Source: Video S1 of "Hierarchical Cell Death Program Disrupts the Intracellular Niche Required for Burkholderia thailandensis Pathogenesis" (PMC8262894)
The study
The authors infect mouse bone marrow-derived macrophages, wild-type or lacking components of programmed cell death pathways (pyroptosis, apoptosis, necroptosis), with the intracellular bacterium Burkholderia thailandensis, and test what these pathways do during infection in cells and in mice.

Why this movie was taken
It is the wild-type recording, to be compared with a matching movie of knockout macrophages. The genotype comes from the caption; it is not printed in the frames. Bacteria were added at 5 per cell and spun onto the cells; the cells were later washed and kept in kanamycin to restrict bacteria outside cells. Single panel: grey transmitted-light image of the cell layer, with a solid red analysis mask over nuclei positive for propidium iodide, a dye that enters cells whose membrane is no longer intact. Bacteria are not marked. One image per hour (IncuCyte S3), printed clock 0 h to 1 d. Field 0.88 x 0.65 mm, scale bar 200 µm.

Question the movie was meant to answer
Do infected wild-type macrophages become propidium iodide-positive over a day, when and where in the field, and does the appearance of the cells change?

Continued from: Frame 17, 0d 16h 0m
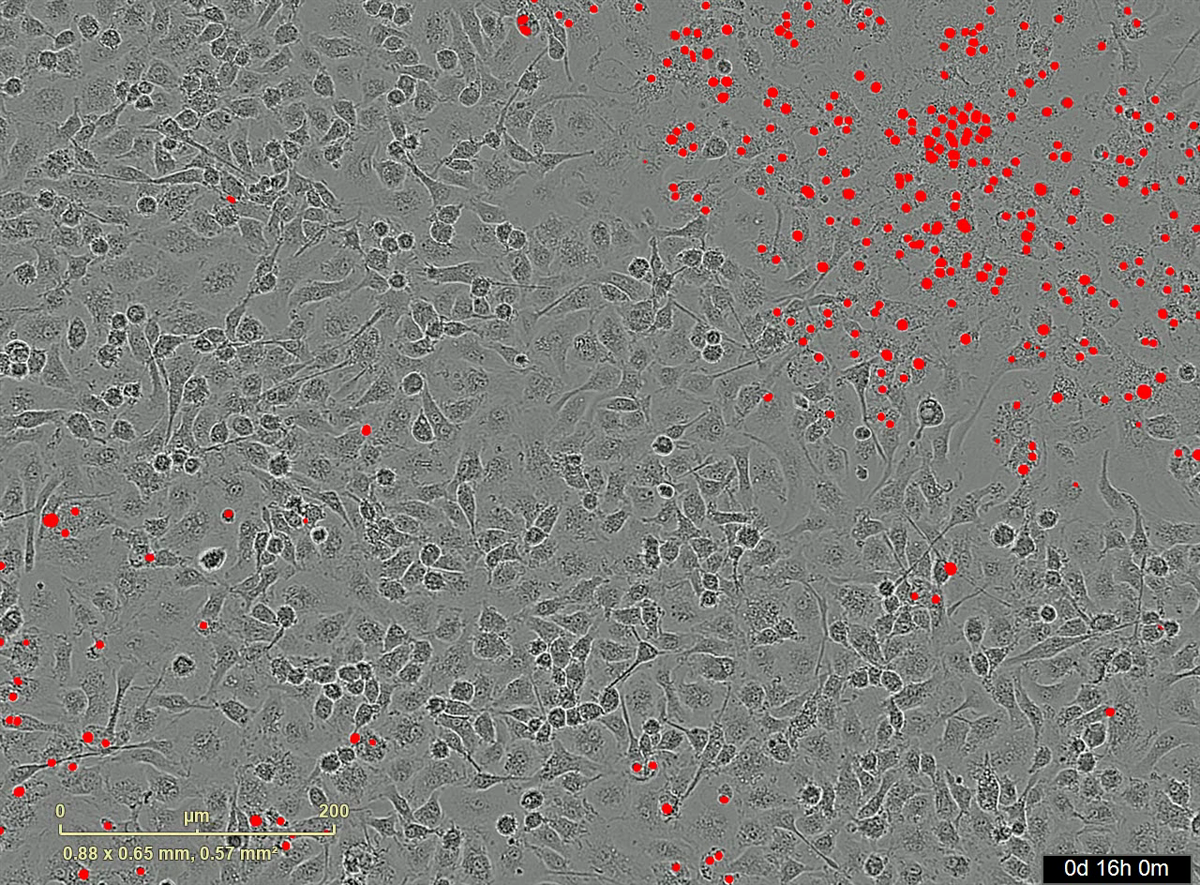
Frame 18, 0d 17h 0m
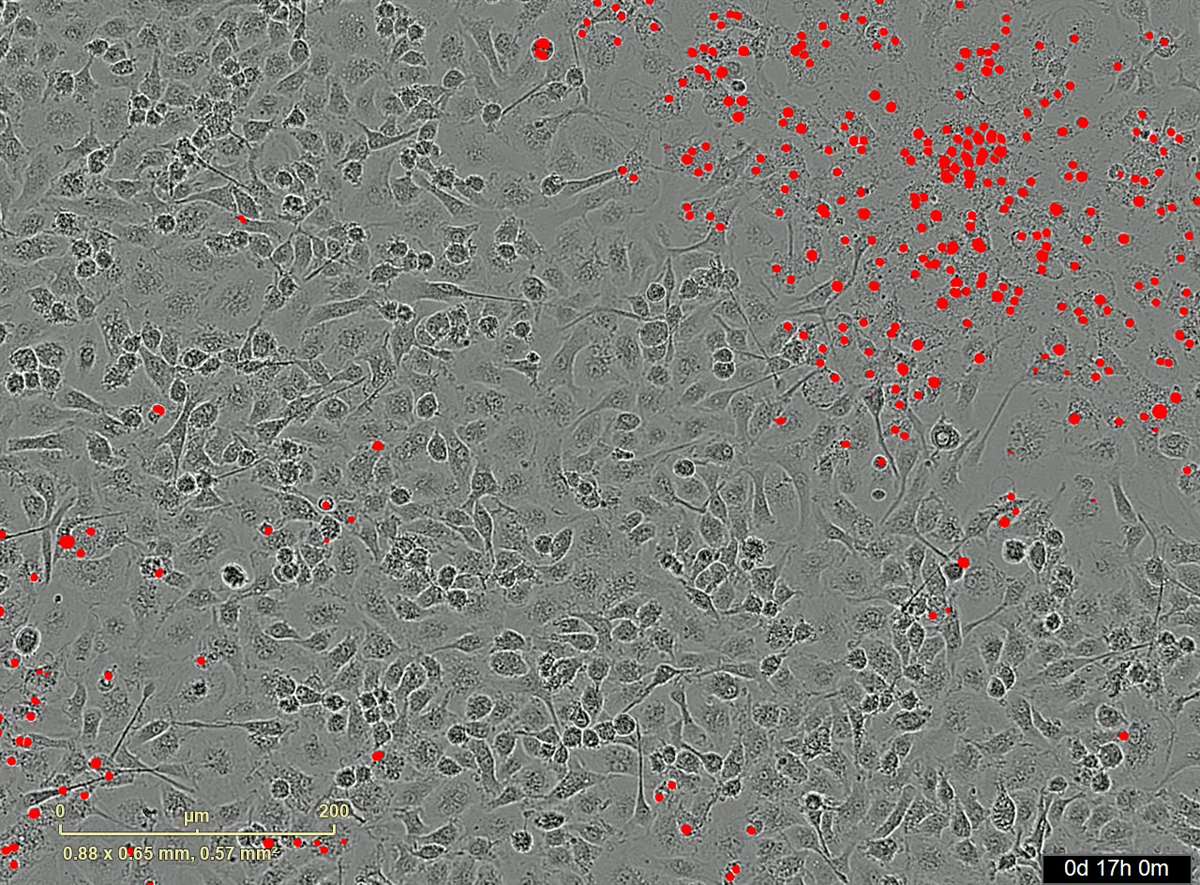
The main focus spends a third quiet hour while living macrophages at its border rearrange the dead. After drift is allowed for, the packed core and nearly all outer propidium iodide-positive nuclei match those at 16 h, strengthening the case for a real slowing, although hidden replication remains possible.

At the lower margin, the group of three positive nuclei moves about 35 µm out of the dead zone to lie among granular living macrophages, while nearby remnants stay put. The small group reached by an elongated macrophage an hour ago keeps fading, its signal falling to about a third while bright nuclei beside it hold theirs. Phagocytes are therefore probably dragging, engulfing or digesting corpses, which could clear bacteria or pass them on.

New dye entry is isolated. A small, compact round cell beside the vacuolated macrophage now becomes positive; rounding before leakage could fit apoptosis with late lysis, but does not prove it. Two positive nuclei also appear at the tip of a long macrophage at the left margin, either fresh deaths or picked-up corpses. The vacuolated macrophage still excludes dye, and scattered additions at left form no packed core.

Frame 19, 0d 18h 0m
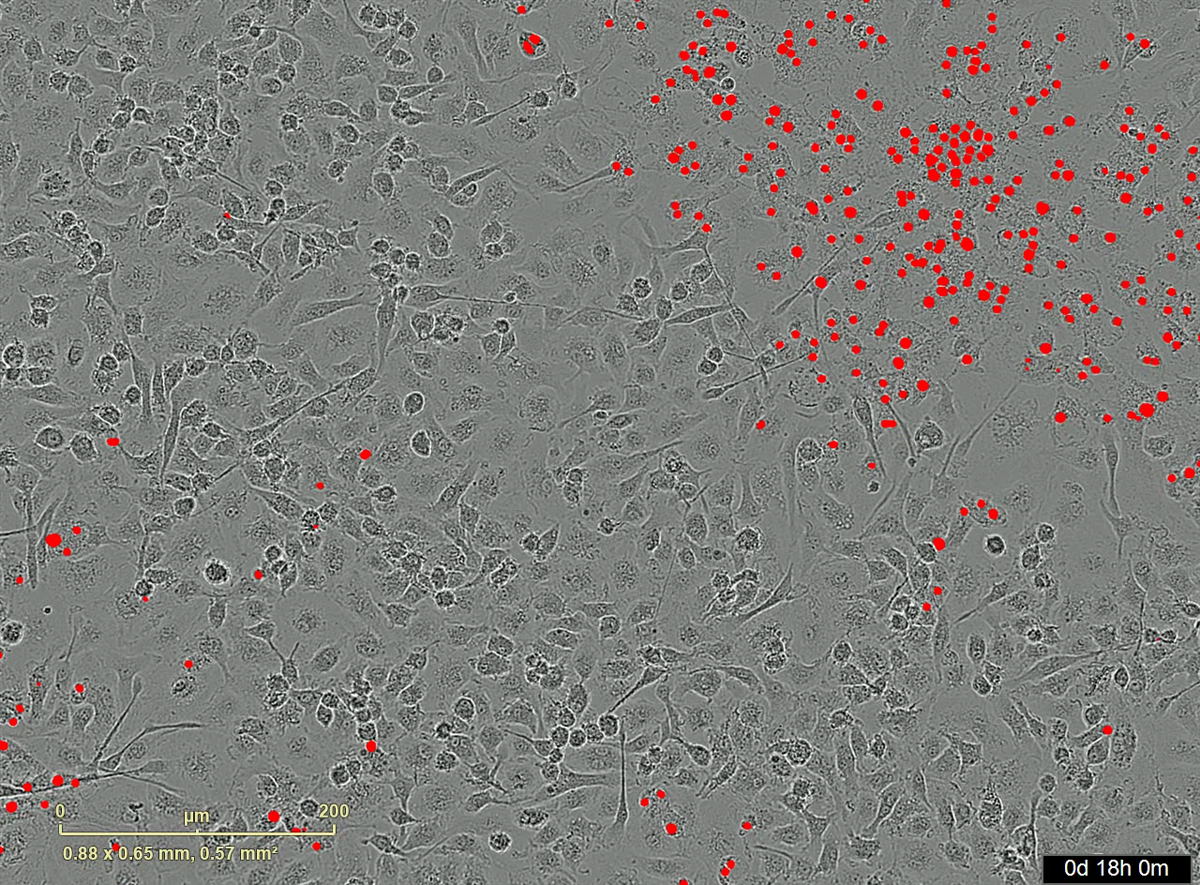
The main focus stays quiet for a fourth hour, and cleanup, not new lysis, now dominates its border. Once drift is allowed for, the packed core and nearly all surrounding propidium iodide-positive nuclei match those at 17 h. Living macrophages, however, push deeper from the left: elongated cells move several tens of µm to lie among corpses within about 50 µm of the core, still excluding dye. They are probably drawn by signals from dying cells, and their survival suggests that the remnants are not immediately lethal, though infection could kill them later.

The compact cell that leaked at 17 h now gives a much smaller signal at the tip of a spindle-shaped macrophage, consistent with uptake or DNA breakdown. The lower-margin trio changes arrangement within granular living cells, supporting phagocytic handling. The vacuolated macrophage beside the dead zone remains intact, as does a broad, granular neighbour. Positives on the left and bottom do not expand into packed foci.

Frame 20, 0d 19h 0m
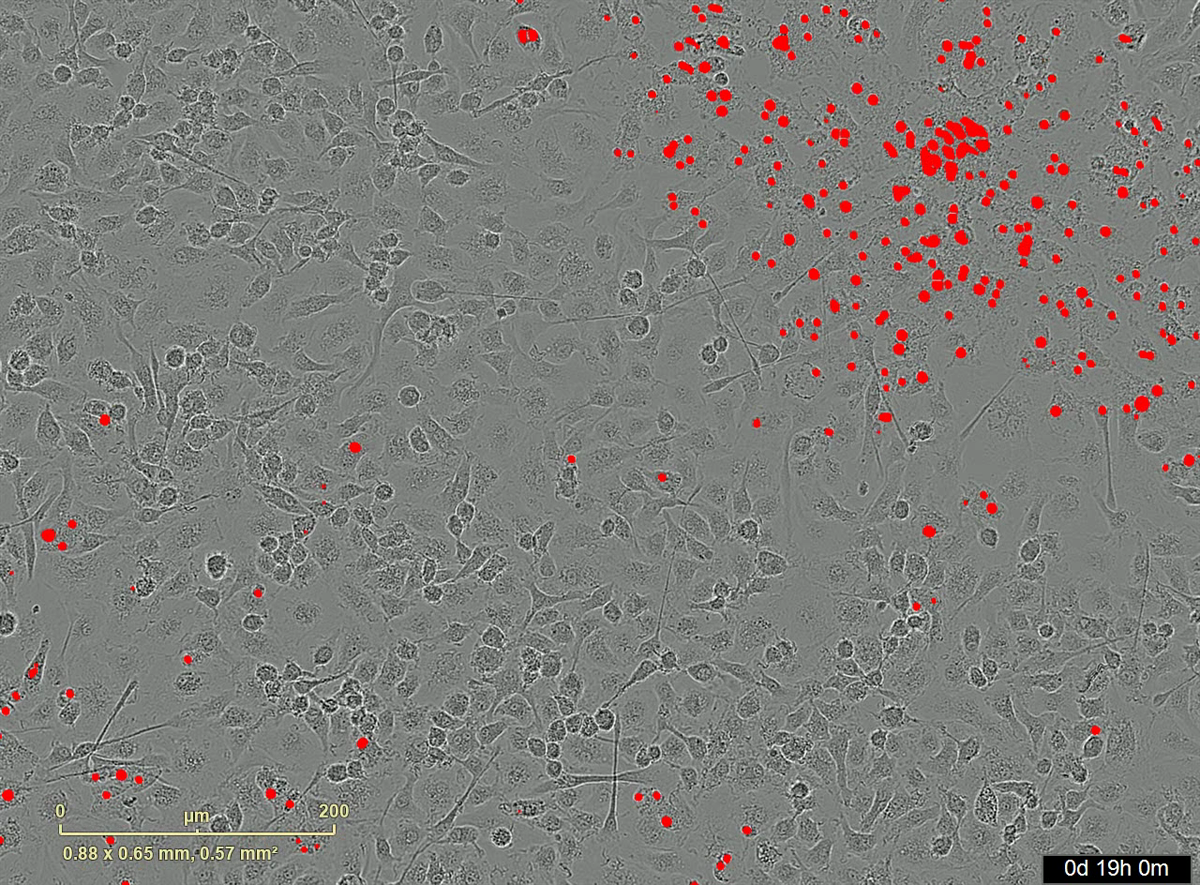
The main focus holds for a fifth hour, with almost no newly leaky macrophages at its border, while corpse handling continues. In the packed core, propidium iodide signals broaden and run together without the group spreading. The softer focus makes merging of the mask a likelier cause than swollen nuclei or released DNA, so this is not evidence of new lysis.

At the lower left, four positive nuclei keep their arrangement while travelling together about 50 µm, against the field drift. One mobile macrophage is therefore probably carrying engulfed corpses, so that cluster partly reflects transport, not local death. In the lower-margin trio, one nucleus's signal shrinks to about a third while its companions keep theirs; digestion is possible, but a nucleus lifted or turned out of focus inside its carrier would look the same.

The vacuolated macrophage contracts into a smaller, ragged cell yet still excludes dye; it may be stressed, or simply changing shape. Two isolated nuclei become positive near the centre, far from the focus, among intact neighbours: fresh individual deaths or corpses that rose above threshold, not yet another focus.

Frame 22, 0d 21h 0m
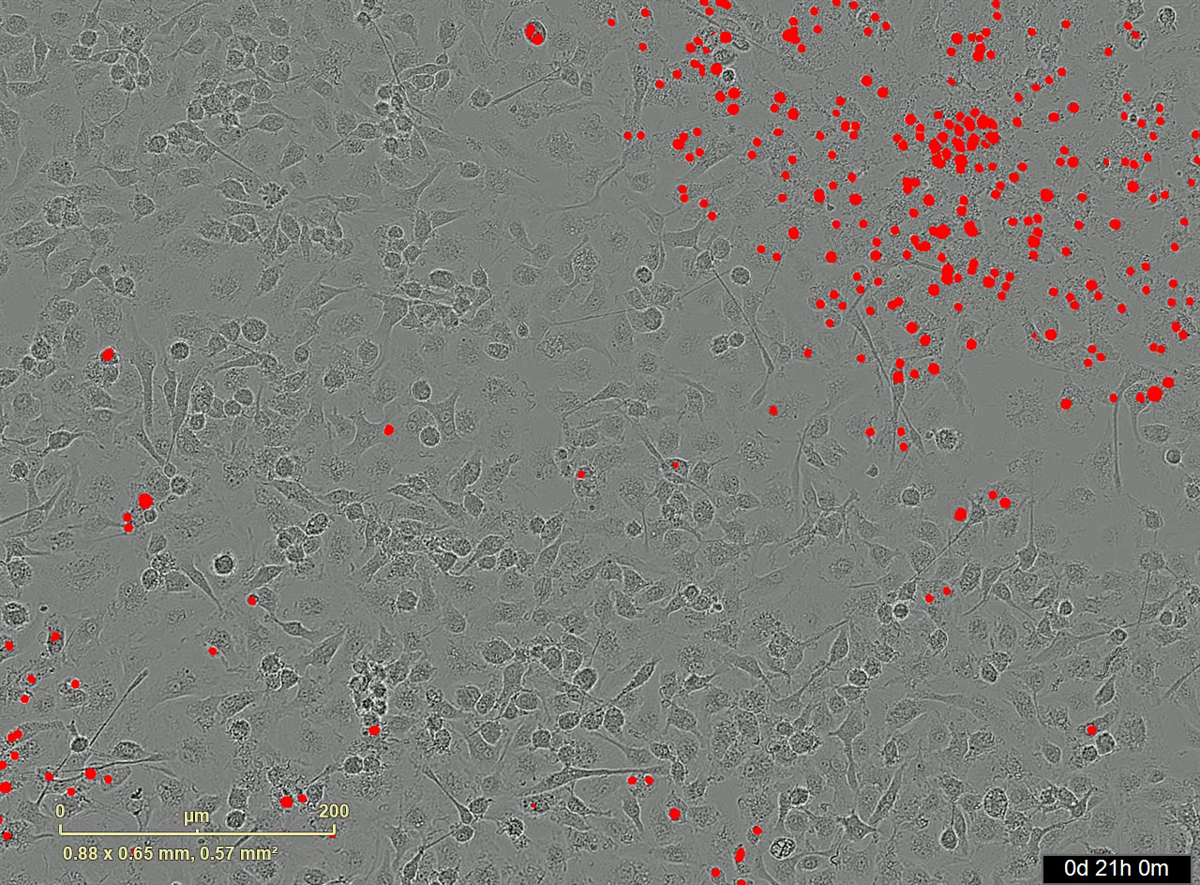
The main focus remains quiet for seven hours in all, while living macrophages keep moving the dead. With drift allowed for, nearly all propidium iodide-positive nuclei around the core keep their places, and the core resolves into separate nuclei, with no swelling or released DNA.

At the left, a trio of positive nuclei is drawn into a tight clump by 20 h and carried off by 21 h, its largest nucleus travelling about 65 µm. The neighbouring group of four reverses, going back about 30 µm in formation, as a carrier moving to and fro would do. Below the focus, a lone corpse closes on a pair beside a branched living macrophage, and another pair slides outward along an elongated one. Several phagocytes are therefore probably hauling or engulfing corpses, which might clear bacteria or disperse them.

The ragged, formerly vacuolated macrophage still excludes dye. Extra positives at the left edge partly enter by drift, and no second packed core appears.

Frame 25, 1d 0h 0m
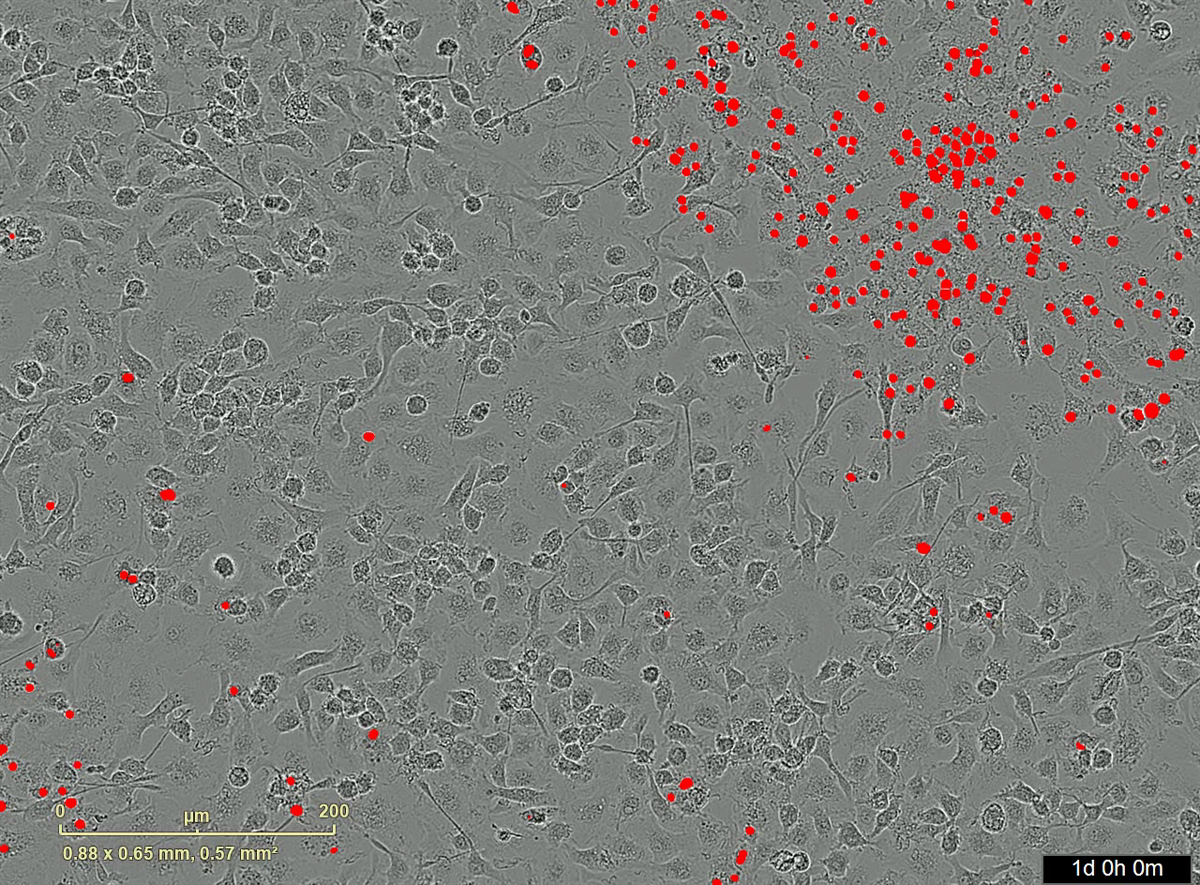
The main focus ends the day without renewed spread: with drift allowed for, its core and nearly all surrounding propidium iodide-positive nuclei match those at 21 h, making ten quiet hours, though the focus runs off the top and right of the field, where its edge is unseen. Late lysis is individual. The ragged, formerly vacuolated macrophage appears about 25-30 µm away and positive by 22 h, so its contraction was probably stress before membrane failure, unless a neighbour picked up a corpse there. No neighbours follow.

Corpse handling continues. A living macrophage lies over the faded group at the lower margin at 22 h, where only traces remained already. The dimmed nucleus of the lower trio is bright again, so it had not been digested. The left-hand clump splits, its pair ending about 65 µm from the large nucleus, against about 20 µm at 21 h.

Most macrophages elsewhere remain intact, without obvious giant cells. In the matching recording of cells lacking caspase-1, -11 and -8 and RIPK3, the grainy sheet and rods instead cover nearly the whole field by 15 h. Death pathways therefore probably confine spread here by removing the replicative niche, helped by kanamycin; which pathway matters is not shown.

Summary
Macrophages engulf *B. thailandensis* and, in other work, lyse through gasdermin pores when they sense it in the cytosol, which can remove its niche. For six hours the layer kept its membrane barrier, with only scattered propidium iodide-positive nuclei, some probably corpses from culture. A grainy patch with wavy strings of dark rods, probably bacteria, appeared in the upper right by 6 h. At 7 h it held round nuclei without borders between them, and by 8 h about 25 to 30 packed nuclei had become positive almost together, fitting failure of one fused cell or near-simultaneous lysis of neighbours. Lysis then spread outward at roughly 25-40 µm per hour, leaving flat, granular remnants and about 200 positive nuclei by 14 h, while the strings became hard to find. Some macrophages turned flat and granular before admitting dye. The front then nearly stopped and stayed put to 24 h, while living macrophages entered its border and apparently moved corpses. Smaller lower-left and bottom groups never formed a packed core. Most macrophages elsewhere stayed intact.

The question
Yes: infected wild-type cultures become propidium iodide-positive, but locally. Positives are few and scattered at 0 h, concentrated in an upper-right focus at 9 h, and spread across that region by 15 h; the 18 h and 24 h frames show little further expansion within the field. Appearance changes there from discrete cells to flat, granular remnants, while macrophages elsewhere remain mostly intact, without obvious giant cells. The matching recording of cells lacking caspase-1, -11 and -8 and RIPK3 starts alike at 6 h, but its grainy sheet and rods cover nearly the whole field by 15 h with about 30 positives; then positives jump to about 400 by 17 h, many in huge packed clumps. Together the movies suggest that these pathways confine spread by killing early. They are one field each, without an uninfected control or labelled bacteria, and cannot say which pathway acts.

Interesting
Borderless nuclei admitted dye nearly together between 7 and 8 h. Wild-type macrophages may form a giant cell before lysis stops it. Confidence is moderate, since fusion itself was not seen; in other infected macrophages, fusion at 6-12 h preceded lysis [PMC7082077]. Mixing two differently labelled macrophage populations, with frequent imaging and a fusion-defective type VI secretion mutant, would test this.

The front stalled after 14 h despite intact macrophages nearby, whereas the knockout sheet did not. Lysis may have removed the replicative niche, perhaps helped by kanamycin or by neighbours becoming primed; elsewhere, replication in macrophages fell as pyroptosis rose, mainly through caspase-1 [PMC5988316]. The stall is clear in this field; its cause is only partly settled. Fluorescent bacteria, with caspase-1, caspase-11 or gasdermin D knockouts tested singly, could separate these explanations.

Living macrophages apparently carried corpses: at 17-21 h, groups of positive nuclei moved about 30-65 µm, some keeping formation and one reversing. This could clear bacteria or disperse them. Transport is fairly likely, engulfment less certain, and its effect unknown. Labelled living macrophages, fluorescent bacteria and blocked corpse uptake, with later survival of the carriers followed, would test it.

